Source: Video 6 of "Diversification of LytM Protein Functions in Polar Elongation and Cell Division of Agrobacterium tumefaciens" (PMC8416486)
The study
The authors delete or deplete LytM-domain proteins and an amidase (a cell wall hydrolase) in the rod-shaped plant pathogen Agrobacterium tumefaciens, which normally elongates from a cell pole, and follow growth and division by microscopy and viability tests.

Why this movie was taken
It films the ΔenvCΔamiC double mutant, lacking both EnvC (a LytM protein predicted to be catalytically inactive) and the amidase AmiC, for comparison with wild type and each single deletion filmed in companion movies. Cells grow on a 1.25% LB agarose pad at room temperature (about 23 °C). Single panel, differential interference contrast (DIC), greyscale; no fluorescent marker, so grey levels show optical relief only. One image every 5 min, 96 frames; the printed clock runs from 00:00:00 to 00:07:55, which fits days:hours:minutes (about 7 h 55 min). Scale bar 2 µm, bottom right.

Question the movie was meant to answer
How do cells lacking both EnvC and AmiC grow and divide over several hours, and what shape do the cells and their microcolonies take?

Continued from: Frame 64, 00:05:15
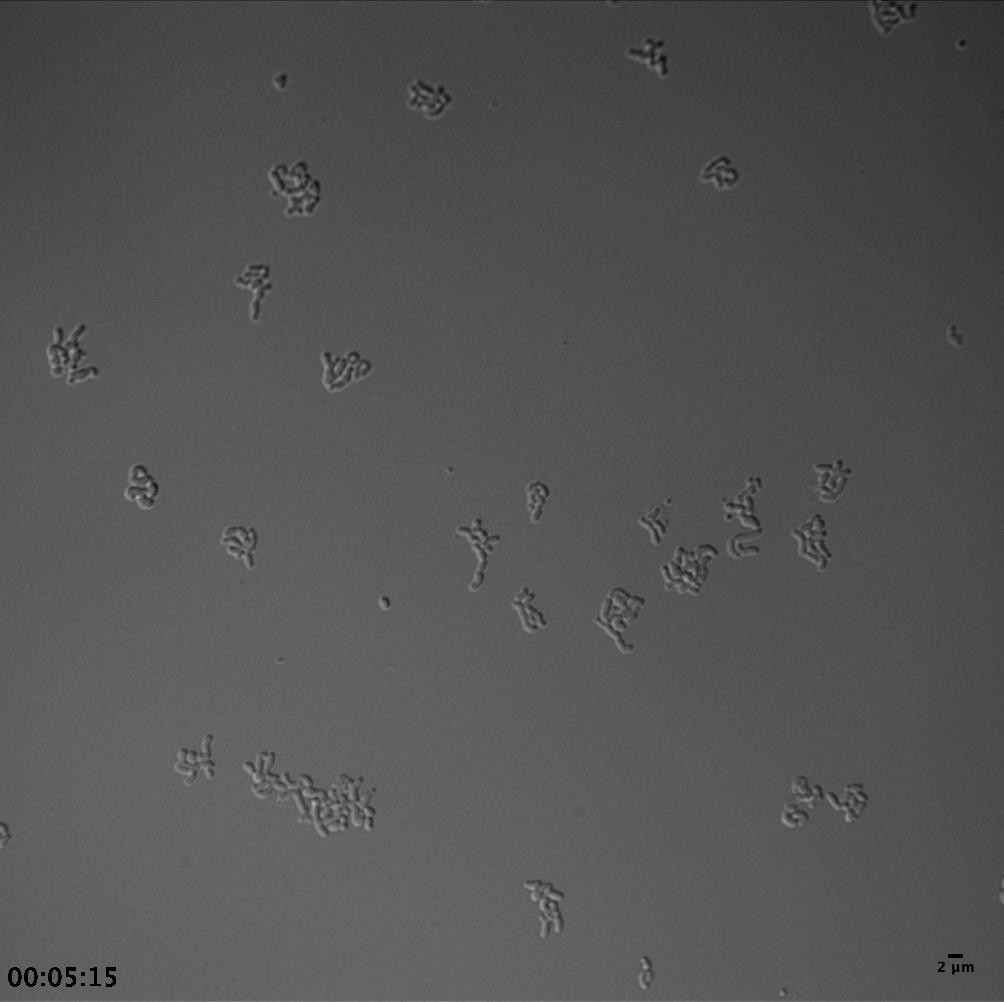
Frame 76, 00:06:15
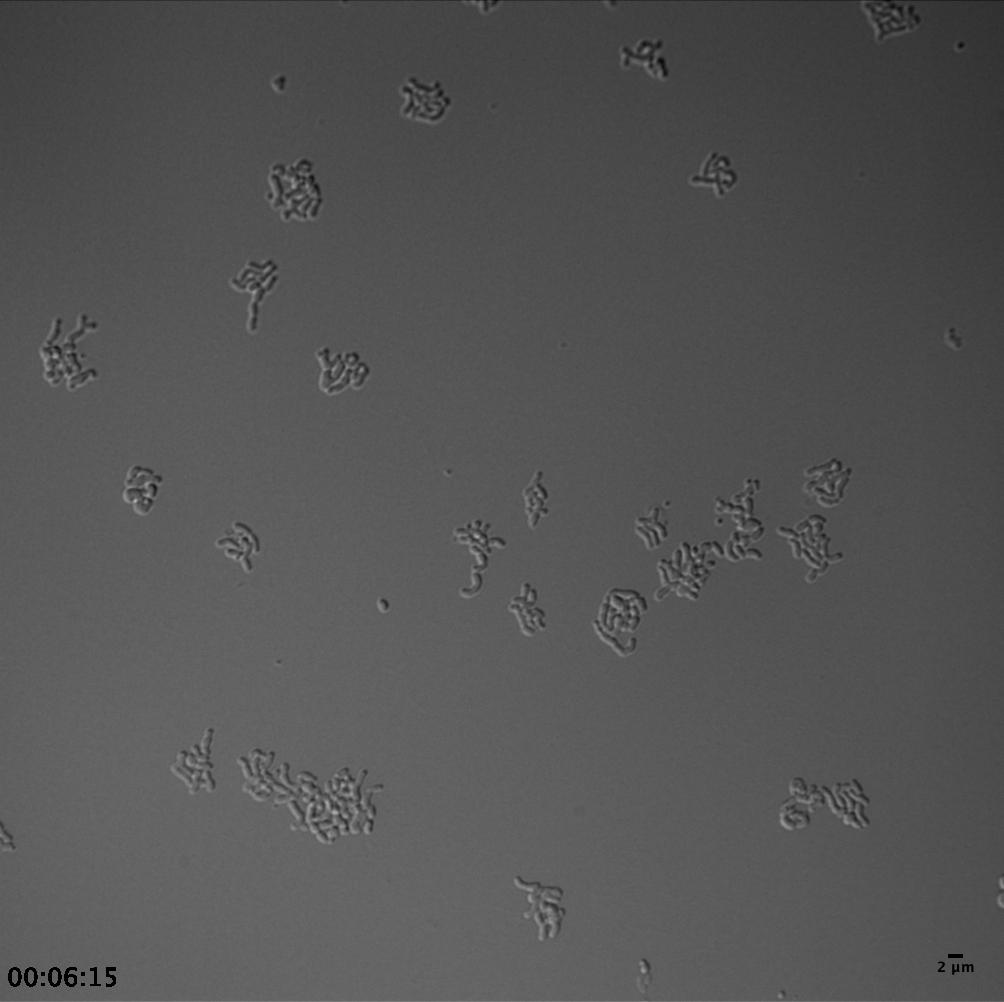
The growth zones themselves are now splitting. In the far-left cluster, one upper arm elongates, its tip broadens at about 00:05:50, and within ten minutes two tips diverge into a Y, both of which lengthen. Two growth sites have probably arisen from one pole, so at least some branching comes from misplaced wall synthesis rather than daughters held at an angle. In Agrobacterium lacking the pole-organising protein PopZ, growth poles also widen and split into two (PMC5686542), so pole control may be disturbed here, directly or as a secondary consequence.

Septated segments also behave as separate growing cells. The rounded end segment of the long-armed central cluster lengthens into a hook while still meeting its arm at a narrow junction, and the U-shaped tail becomes several short lobes. In the small cluster left of centre, curved rods fan out with visible gaps, so some release probably does occur.

A third compartment bursts: in the two-lobed cell at the lower edge, the lower lobe, itself grown into a loop, loses almost all relief between 00:06:05 and 00:06:10, while the upper lobe stays sharp. The two lower-right clusters grow into contact. The oval cell remains inert.

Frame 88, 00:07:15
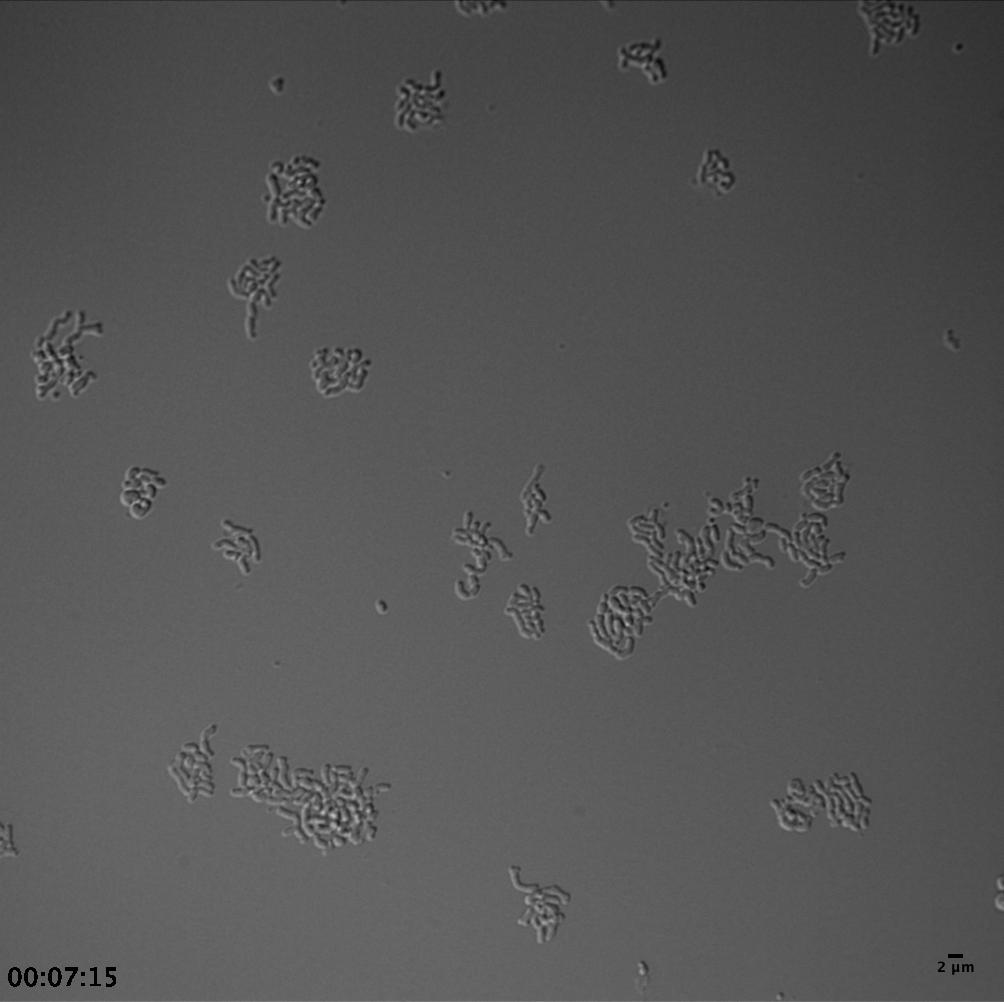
Continued elongation is now joining separately founded microcolonies. On the right, the small cluster and the middle mass grow into each other, a narrow arm from the middle mass reaches the large rounded cluster about halfway through the hour, and the rightmost cluster's arm meets its neighbour. This is contact, not evidence of a shared wall. Within the masses, many short, curved rods pack side by side, so septation is keeping pace with growth.

Pole splitting recurs. In the far-left cluster the right branch of the Y lengthens, then its own tip widens after about 00:06:35 and begins to divide in two, so the defect passes to a newly made pole. The compact upper cluster pushes out a new arm, and the hooked end segment of the central cluster curls almost into a ring. In the small cluster left of centre, the long outer rod divides and its upper half swings clear, so some daughters do separate.

Two more compartments probably lyse. In the small upper-right cluster a long side arm and a lower tip vanish together at about 00:06:35, and in the compact upper cluster the curved rod along one edge collapses just as this hour ends. Neighbouring rods survive both times. The oval cell remains inert.

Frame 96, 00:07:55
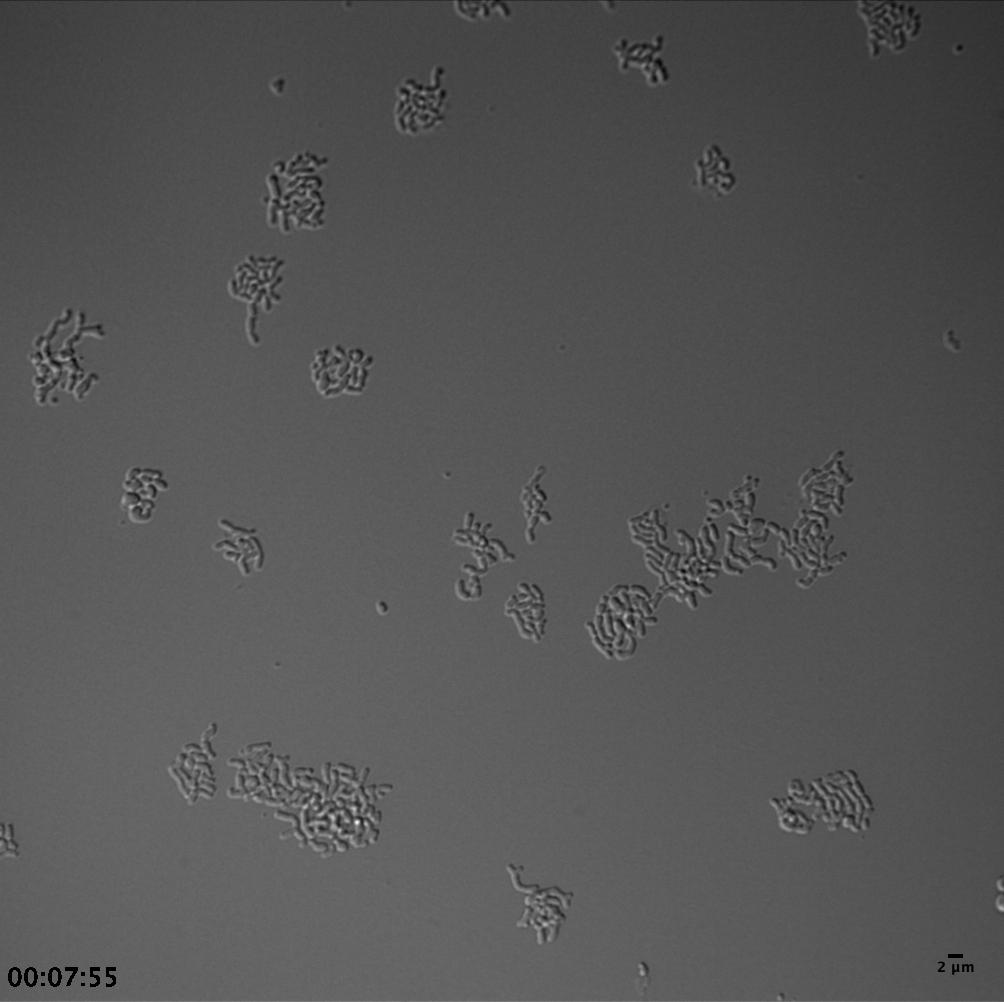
The mutant cells are still elongating and constricting at the end of the film, and their products form branched, lobed microcolonies. In the upper-left cluster, the outermost segments gradually swing outward and a short arm extends from the edge. The two clusters at the right end of the merged group also press into broader contact, and the central cluster's hooked segment curls further toward a closed ring. Bright spots strengthen inside the large rounded cluster and the densest lower mass, where crowded cells are probably tilting or overlapping, though DIC cannot prove a second layer.

The far-left Y persists with both branches, and the tip of its right branch is now itself forked, supporting lasting extra growth sites. No new lysis is clear, and the oval cell has stayed inert throughout.

Over eight hours, then, loss of EnvC and AmiC leaves growth and division working, with the area covered by cells doubling about every 2.7 h, but gives curved cells, branching and occasional lysis. Staying in a compact microcolony is not itself a defect, since wild type does so on the same kind of pad. Misplaced polar growth is best supported; slow septal cutting is expected but not shown. The single mutants in their companion films are curved and lobed too, so this film does not show that the second deletion adds a new kind of defect.

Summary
*Agrobacterium* cells elongate from restricted wall-growth zones, constrict at a septum, and must then cut the peptidoglycan their daughters share. AmiC is an amidase and EnvC is probably an amidase activator, so the mutant should mainly struggle with that cutting. At 00:00:00 many cells were already bent, notched or three-armed. Between 00:00:20 and 00:00:30 one bent rod snapped into two side-by-side halves, so division can still finish quickly. By 00:01:30 a side arm had grown about 2 µm off the long axis, and by 00:02:15 that arm had divided near its base and its outer part had swung aside. Single founders became lobed clusters whose segments grew while packed together. From 00:04:15 single compartments lysed abruptly, with further events at 00:04:55, 00:06:10, 00:06:35 and 00:07:15, each sparing adjoining segments. A growing tip forked at about 00:05:50. From 00:06:15 to 00:07:55 expanding microcolonies pressed into each other and curved, short rods crowded together, while a few founders stayed inert throughout.

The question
Cells lacking EnvC and AmiC keep elongating and dividing for eight hours, covering twice the area about every 2.7 h, but as curved, lobed and branched bodies. Their colonies are irregular in outline. The companion films narrow what this means. Wild type grows as straight rods, somewhat faster (about 2.1 h between hours 2 and 6), and its daughters also pivot and stay together in compact colonies. Failure to disperse is therefore not the defect; curvature, branching and irregular packing are. The ΔenvC and ΔamiC films show curved, lobed cells and colonies at least about as irregular, so no clear extra defect appears in the double mutant. The movie answers growth and shape well, division less so: DIC cannot distinguish an uncut septal wall from adhesion or confinement by agarose, and shows neither membrane closure nor wall synthesis. Slow septal cutting remains a reasonable expectation, not a demonstration.

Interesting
First, one arm of the far-left cluster forks into a Y from about 00:05:50, and the tip of its right branch begins to fork again after about 00:06:35. One growth pole has probably split, and then a new pole has too. I am confident of the first fork, less so of the second and of the cause. Loss of the pole organiser PopZ also splits growth poles (PMC5686542). Sequential fluorescent D-amino acid pulses with a polar growth marker would test it.

Second, lysis takes one or two compartments within a single five-minute interval, five times, while adjoining segments survive and usually grow on. Membranes probably close before daughters move apart. Confidence is fairly high for the abrupt loss, moderate for its link to the mutations, since similar losses occur in the single-mutant films and one rod fades in the wild-type film. Photobleaching cytoplasmic GFP in one lobe would test compartment closure, and propidium iodide would test lysis.

Third, founders differ despite sharing a genotype: the small oval cell and two others never grow, and in the lower-right pair one cluster becomes orderly parallel rods, much like wild type, while its neighbour stays rounded and lobed. Founders may inherit different amounts of wall or pole damage. The difference is clear, the cause a guess. Tracking lineages from earlier generations with a viability dye would test it.

